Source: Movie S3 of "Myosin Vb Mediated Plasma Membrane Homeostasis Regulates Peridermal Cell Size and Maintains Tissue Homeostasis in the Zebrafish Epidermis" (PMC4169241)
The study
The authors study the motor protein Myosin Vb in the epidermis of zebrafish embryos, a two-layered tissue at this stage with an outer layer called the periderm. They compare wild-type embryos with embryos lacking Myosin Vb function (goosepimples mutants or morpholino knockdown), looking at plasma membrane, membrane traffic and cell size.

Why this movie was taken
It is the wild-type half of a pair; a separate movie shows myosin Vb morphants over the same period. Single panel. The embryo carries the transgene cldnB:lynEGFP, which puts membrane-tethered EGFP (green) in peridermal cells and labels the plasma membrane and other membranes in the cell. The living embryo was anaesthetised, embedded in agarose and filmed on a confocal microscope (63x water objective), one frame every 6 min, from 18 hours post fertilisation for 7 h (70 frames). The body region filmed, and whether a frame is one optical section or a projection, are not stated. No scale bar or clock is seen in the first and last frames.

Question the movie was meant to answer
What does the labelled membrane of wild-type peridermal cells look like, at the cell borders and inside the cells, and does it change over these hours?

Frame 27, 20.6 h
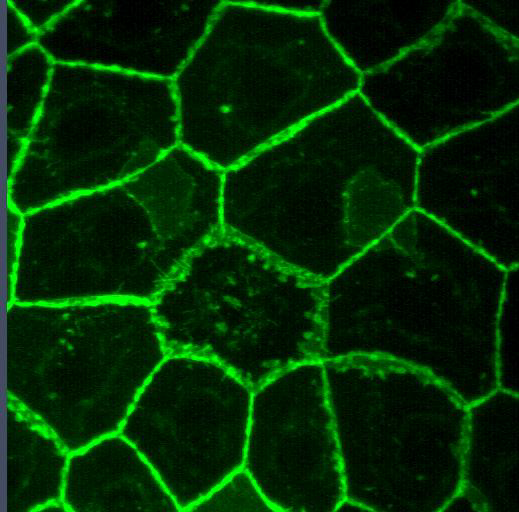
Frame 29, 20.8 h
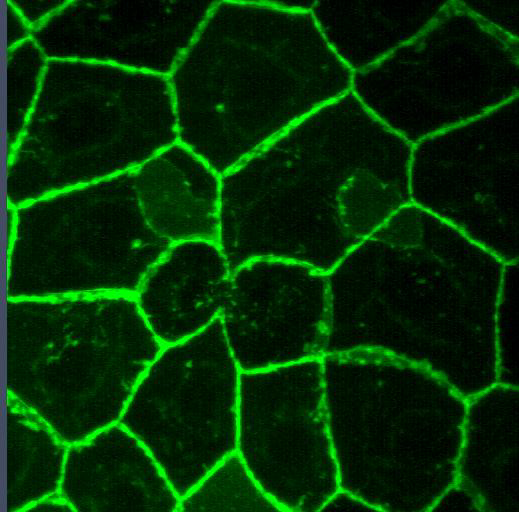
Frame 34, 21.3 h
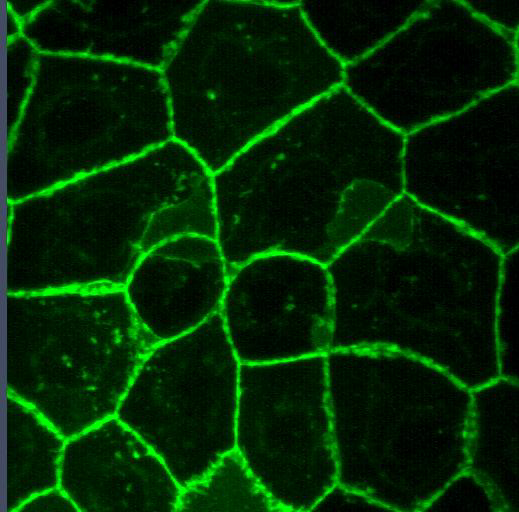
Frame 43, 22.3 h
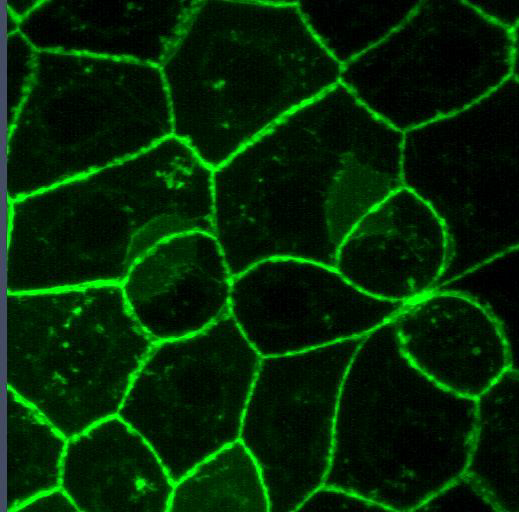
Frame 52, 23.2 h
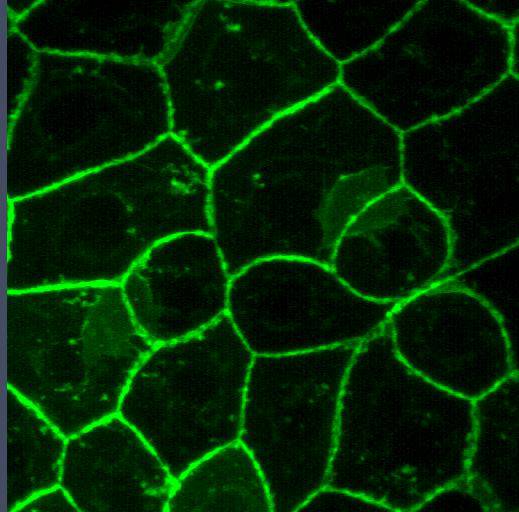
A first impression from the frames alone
Whole-perimeter membrane fringe precedes the furrow and is lost when the daughters form. Seen: in each division the cell scatters its internal puncta and nearly its whole border becomes ragged. Within about 6-12 min of furrowing the daughters have mostly smooth, compact borders. Known: mitotic cells elsewhere disperse endosomes and Golgi, and can leave retraction fibres when they round. Inference: the fringe may hold folded surface membrane that is spread over the daughters. The background does not mention division, and a cell unable to recycle membrane might fail at this step. Fringing alone is not specific, because borders also fray without division.

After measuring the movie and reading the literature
Skin cells' borders fray just before dividing
In one normal zebrafish embryo, all four outer skin cells seen dividing frayed into spiky membrane along most of their outline about 12-18 minutes before splitting and then mostly smoothed, whereas three dividing cells in one embryo lacking Myosin Vb showed no strong fraying.

The cause of this fringe is untested: the movie has no depth information, no mosaic label and no actin or mitotic marker. What is seen is clear. In 4 of 4 divisions in one wild-type embryo, the border of the mother cell breaks into spikes and beads 12-18 min before the furrow, while small bright bodies scatter inside. Coverage of the band just inside the border rises from about 0.15 to 0.59, 0.43 and 0.34 in three cells and to 0.29 in a fourth cut by the image edge. The rises of 0.18-0.39 in A, B and C exceed the largest of 50 non-dividing cell-windows, 0.11. The fringe covers 22/24, 18/24, 13/22 and 11/17 of the perimeter sectors, against at most 33% in non-dividing cells, so 'most of the perimeter' is safer than 'whole'. Daughters of the three measured cells return near baseline, although some borders stay ragged.

Several measurements cut the other way. Fold change and outline area do not separate dividing from other cells. Two cells fray without dividing in view. In cell A the band outside the border rises too, and border signal falls in A and B but rises slightly in C.

My inference is mitotic rounding against attached neighbours, which exposes or stretches ruffles already there, like retraction fibres. The stored-membrane idea is not supported: daughters cover 72-89% of the mother's outline, though height is unknown.

The morphant movie has three divisions and none has a strong fringe. The fully visible cell loses coverage before its furrow, with either baseline; one edge-cut cell rises weakly, within the range of non-dividing morphant cells. Dimming the wild-type movie to 40% leaves its fringe intact, so bleaching alone is unlikely to be the reason. All three morphant cells furrow, so a strong fringe is not needed for that step. With one embryo of each kind, and morphant borders already smooth at this age, dependence on Myosin Vb at division is only suggested.

The paper reports the ruffles and their general loss in morphants (Fig 4), and Figs 2, 5 and S7 do not show the division-timed fringe. The nearest outside paper opened finds apical microridges vanishing just before the furrow in the same tissue. What is left as new is the timed basolateral-type fringe at division and the morphant comparison. My searches found no report of it, but they cover only open titles and abstracts.

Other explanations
1. Optical tilt: the rounding cell's side wall slopes, so existing ruffles are seen more face-on; may contribute, 35%. For: ridge dims while band widens. Against: discrete spikes in frames 27-28 and 39-40. Cannot be separated without z.
2. Neighbours' protrusions filling vacated space; may contribute, 20%. For: both sides carry lynEGFP, and the outward band rises in A. Against: nothing decisive.
3. Membrane reservoir unfolded over the daughters, 10-15%. For: fringe disappears as daughters form. Against: smaller daughter footprint (3 of 3 measured), near-constant signal, and morphant cells furrow without strong fringe.
4. Ordinary fraying unrelated to division, under 5%. For: two non-dividing frayed cells. Against: timed rise in 4 of 4 with rises and perimeter shares outside the non-dividing range.
5. Focus or bleaching in the wild-type movie, under 3%.
Contributors overlap, so these do not sum to 100%.

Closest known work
PMC4169241 (source; opened, passages and figures): same tissue, same reporter, basolateral ruffles and their general loss in morphants. New here: their timed rise before the furrow and the per-division comparison.
PMC4309568 (nearest outside paper; opened, passages): zebrafish superficial epithelium; apical actin microridges shrink to dots and disappear just before the furrow and reassemble during and after cytokinesis. Same tissue and timing; differs in domain (apical), marker (actin) and direction (loss, not gain).
PMC8034978 (opened, passages): Rab25 and abscission in zebrafish surface epithelium; no such fringe in passages read.
PMC6975926 (opened, passages): periderm polarity; nothing on mitotic borders found.
Abstract only: PMC4910015 and PMC9106588 (mitotic retraction fibres), PMC2198941 (area loss and recovery in mitosis), PMC7156592 (division without unfolding reservoirs), PMC6855566 (MYO5B loss delays cytokinesis and misorients spindles), PMC8496789 (later goosepimples study).

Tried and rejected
Late/early ratio as a division detector: fails, one non-dividing window (2.27) exceeds B and C; in the morphant small baselines give ratios up to 5 in non-dividing cells. Outline area alone as a detector: fails, inside the non-dividing range. Bleaching as a full explanation of the morphant result: unlikely after the dimming control. Bright morphant interior masking fringe: local-baseline measure gives the same answer. Border-profile peaks returned NaN and were not used. First measurement run gave no output and was rerun. A suspected fifth division at lower right was a frayed cell not seen to divide. Published apical microridges as the main source: unlikely, as they are lost rather than gained at this step, but not excluded.

